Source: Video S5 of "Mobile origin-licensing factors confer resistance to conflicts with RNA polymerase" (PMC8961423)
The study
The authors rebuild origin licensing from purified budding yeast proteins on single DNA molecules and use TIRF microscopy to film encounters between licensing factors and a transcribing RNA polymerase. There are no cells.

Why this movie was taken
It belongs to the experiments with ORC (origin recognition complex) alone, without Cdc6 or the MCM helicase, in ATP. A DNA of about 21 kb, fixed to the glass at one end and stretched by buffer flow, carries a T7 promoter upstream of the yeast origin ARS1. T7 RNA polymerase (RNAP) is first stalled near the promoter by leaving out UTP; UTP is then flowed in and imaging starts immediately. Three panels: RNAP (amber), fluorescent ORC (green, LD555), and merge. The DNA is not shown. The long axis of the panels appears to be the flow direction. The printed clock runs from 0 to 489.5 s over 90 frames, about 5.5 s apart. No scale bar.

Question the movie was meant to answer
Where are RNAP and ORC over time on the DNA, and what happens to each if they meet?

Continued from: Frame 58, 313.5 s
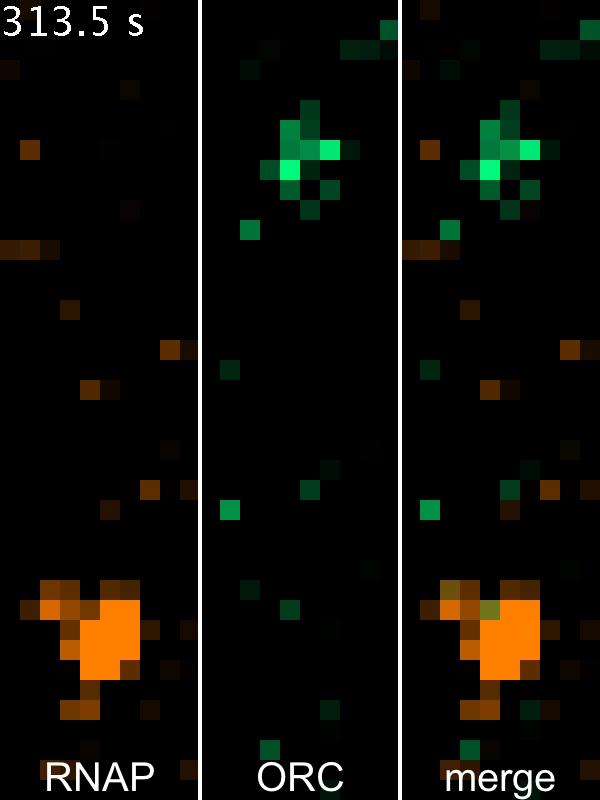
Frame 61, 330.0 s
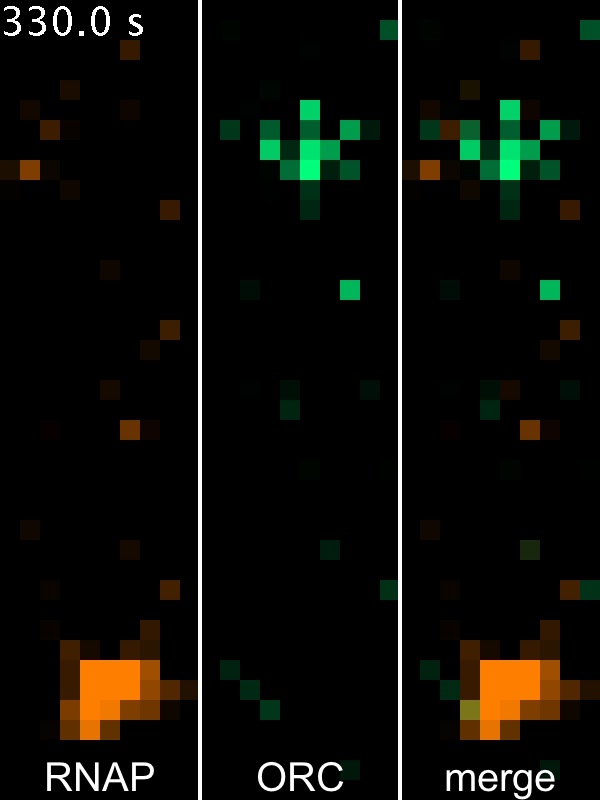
RNAP continues to elongate away from ORC, with most of this interval's gain coming late. Its centre edges forward by about half a pixel or less by 319 s, when its signal is smaller and dimmer, and again by 324.5 s, then lies roughly one and a half pixels farther on at 330 s. The gap to ORC reaches about 26 pixels. A change in DNA stretch should move both proteins the same way, yet ORC's patchy signal leans slightly in the opposite direction at 330 s, so much of the last step is probably transcription. One such step is still too little to show acceleration. RNAP is bright at 330 s, with no sign of termination, but it is nearing the edge of the imaged region.

ORC recovers from its 313.5 s dimming to a compact, bright signal at 319 and 324.5 s, then breaks up again, always at its original site. This supports continued binding. Single-pixel specks of either protein on the other do not persist.

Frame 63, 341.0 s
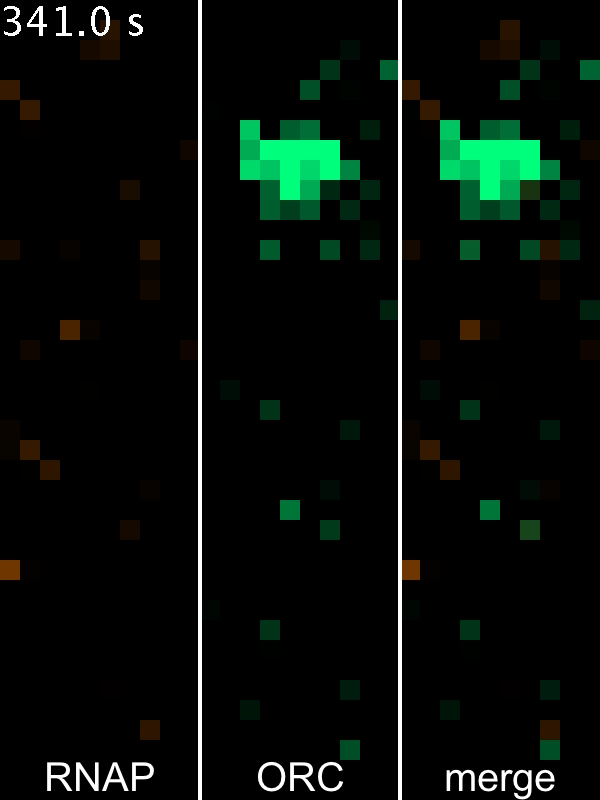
RNAP has probably run off the end of the DNA. It was bright at 330 s but has no spot at 335.5 or 341 s, either at its last position or ahead of it. At its usual pace it would have moved about one pixel, too little to leave the imaged region. Its loss comes after a run from the stall site almost exactly as long as those of companion molecules in the same study: there an RNAP pushing ORC stopped within about a pixel of this distance and was lost some seconds later, and a pushed MCM piled up there and stayed. That distance therefore probably marks the free DNA end. As the whole DNA is about 21 kb, covering it in about five minutes implies at most about 70 nucleotides per second, plausible for T7 RNAP. Dye bleaching or release just short of the end would look the same. A blink is not excluded yet, although RNAP's earlier fading never removed its signal completely.

ORC stays bound at its original site, compact at 335.5 s and strong and broad at 341 s, which argues against general illumination loss or detachment of the whole DNA. Its earlier backward lean has reversed, so it was probably jitter. No ORC signal remains at RNAP's last position.

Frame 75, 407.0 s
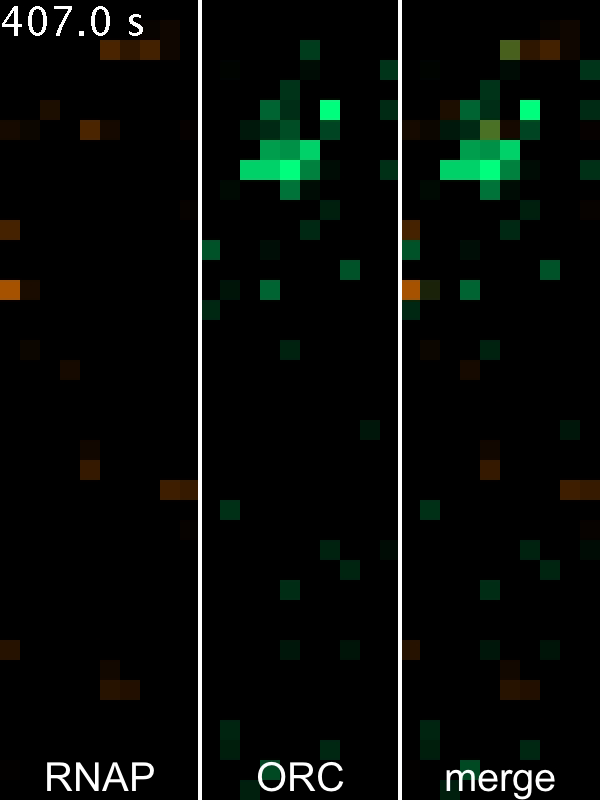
RNAP has finished its observed run, probably by reaching the DNA end, because no sustained signal returns after its loss at 335.5 s. An absence of more than a minute makes a long blink unlikely, as its earlier dimming was brief and never complete. Dye bleaching or release close to the end remains possible.

Dim RNAP-channel clusters appear for one frame each at 368.5 and 396 s, well behind RNAP's last position, and at 401.5 s near it. Similar clusters occur at this strength elsewhere, including away from the DNA's path, so background is the simplest explanation; elongation could not in any case place the original polymerase behind its last position.

ORC remains at its original site, weak at 363 s, strong at 385 s and patchy again at 407 s. It has now stayed about 300 s since RNAP separated from it, so its hold on the DNA does not depend on a polymerase nearby.

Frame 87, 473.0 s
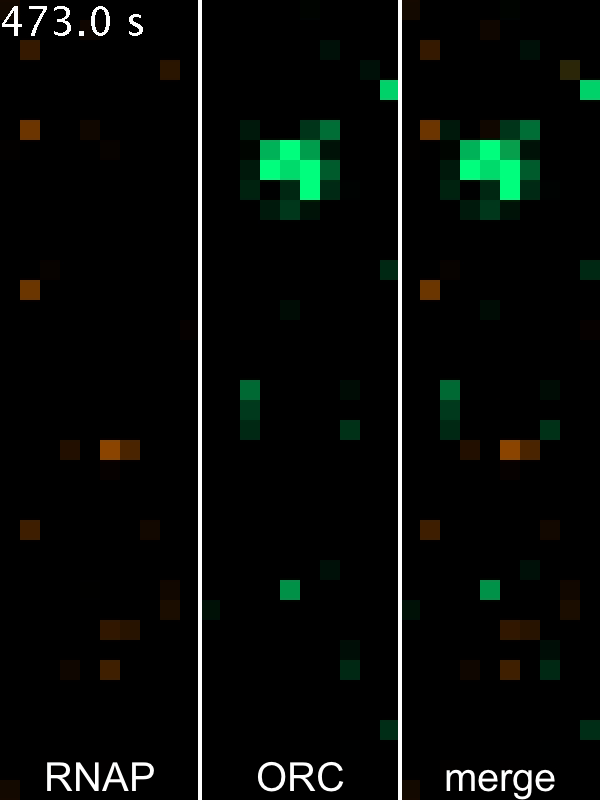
ORC remains bound at its original site with no polymerase seen nearby, so its hold on the DNA still shows no delayed failure about six minutes after RNAP moved away. Its signal is compact and strong at 418 s, breaks up at 429 s, then recovers to a broad, bright spot by 451 s and is strong again at 473 s after a patchier frame, always within about a pixel. Cdc6 and MCM are absent, so this durability belongs to ORC on DNA, although adhesion to the glass is still not excluded.

RNAP shows no sustained return. A small RNAP-channel cluster at 440 s lies near where RNAP was last seen, but it is slightly to one side, is gone by 445.5 s and is no stronger than background clusters elsewhere. It is therefore most likely noise and gives no evidence of a polymerase halted at the DNA end or of continued transcription. The weaker specks at 473 s are scattered like background.

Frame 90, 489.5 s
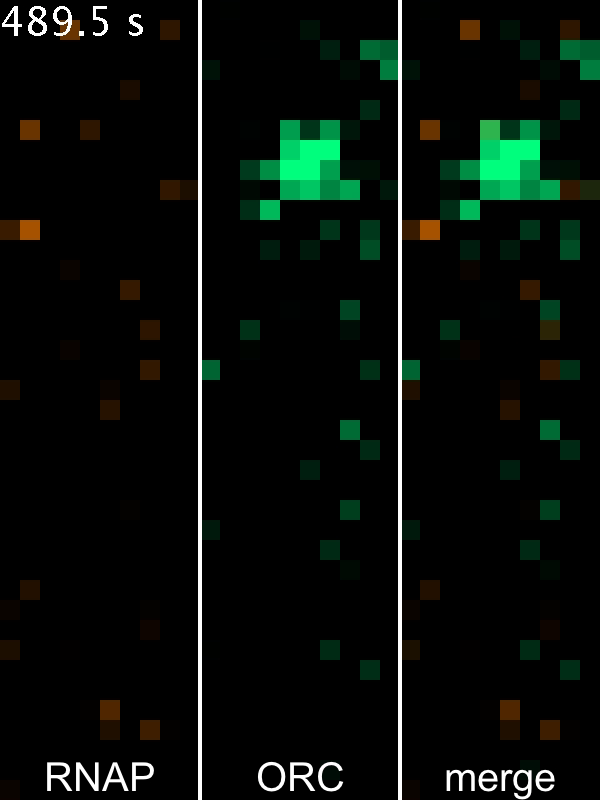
ORC ends the movie still bound at its original site, about 380 s after RNAP separated from it. Its signal is patchier at 478.5 s, then regains a strong core at 484 s and is broad and bright at 489.5 s. Its small sideways shift, about a pixel across the flow axis, is within its usual jitter and is not sliding along the DNA. No RNAP signal persists: the weak specks, including a pair over ORC at 478.5 s, change place from frame to frame like background, so no second polymerase is evident.

For this molecule, the best reading remains that RNAP bypassed ORC and transcribed on while ORC stayed or was rapidly recaptured, without sustained pushing or lasting eviction. If that holds in cells, passing transcription need not strip an origin of ORC, leaving it available to load MCM. The movie does not show how the crossing happened, whether ORC still grips ARS1 specifically, or how RNAP's run ended.

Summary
ORC, an ATPase that marks yeast origins, sits on one DNA in the path of T7 RNAP, a one-way motor powered by nucleotide incorporation. At 0 s RNAP is near its stall site with ORC just beyond it, probably at ARS1. After UTP returns, RNAP shows no clear movement for about 22 s, then overlaps ORC by 44 s. The two centres coincide near 50 s; RNAP fluctuates in brightness but can be followed, lies slightly past ORC from 55 s, clearly so at 71.5 s, and is resolved beyond it by 110 s. It then advances at a nearly constant 0.1 pixel per second, widening the gap to about 10 pixels at 159.5 s, 18 at 253 s, 24 at 313.5 s and 26 at 330 s. Such long one-way travel is best explained by continued transcription. RNAP's signal is lost at 335.5 s, within about a pixel of where pushed proteins in companion molecules come to a stop, so run-off at the DNA end is the likeliest cause; bleaching or release is not excluded. ORC fluctuates in brightness but remains at its original site to 489.5 s, so its hold evidently outlasts the encounter.

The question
The movie answers this partly. The positions over time are clear: RNAP starts behind ORC (0 s), overlaps it (44–60.5 s), emerges beyond it (71.5–110 s) and travels away until 330 s, while ORC stays in place throughout (159.5, 253, 313.5 and 489.5 s). For this molecule, RNAP therefore most likely bypassed ORC, without sustained pushing or lasting eviction. A companion molecule from the same study shows the contrast: there ORC moves with RNAP all the way to the DNA end. The crossing itself is not resolved, because the spots overlap and RNAP's brightness varies. ORC may have kept hold, been transferred or quickly rebound, and a very short push would be missed. ORC stuck to the glass is not excluded; a second RNAP is unlikely, as one continuous path leads through ORC. One molecule cannot show how common bypass is.

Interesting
1. ORC may slow RNAP modestly. From about 27 to 110 s RNAP moves at roughly three quarters of its later speed, lingering just past ORC at 71.5–88 s, whereas an RNAP pushing ORC in a companion molecule shows almost no such lag. Confidence is low: this is one molecule, the spots overlap, and an ordinary pause would look the same. Compare dwell times on DNA with and without ORC or ARS1, at higher frame rate and resolution.

2. ORC stays for about 380 s after separation, without sliding. In other work ORC off origins is often mobile and leaves within about 10 s, while a long-lived population lasts about 20 minutes (PMC7998030), so this stillness favours origin binding both before and after passage. ORC nearly vanishes at 77 s, soon after the crossing, but comparable dimming at 297 and 363 s, with RNAP far away or gone, makes a blink likelier than exchange. Durable occupancy is fairly certain; its identity is not. Mix two ORC colours, wash out free ORC, substitute mutant ARS1 and test poorly hydrolysable ATP.

3. RNAP travels for minutes past ORC, so its processive grip apparently survives the encounter. After 115 s a single constant speed fits its path to within about a third of a pixel, the same as ORC's own jitter, so the apparent pauses (near 143–154 s and 159.5–170.5 s) need not be real. With about 21 kb of DNA, this speed is at most about 70 nucleotides per second. Continued elongation is quite likely. Label the DNA end to correct for stretch and test run-off at 335.5 s, vary nucleotide concentration, and detect the nascent RNA; varying laser power would test for bleaching.

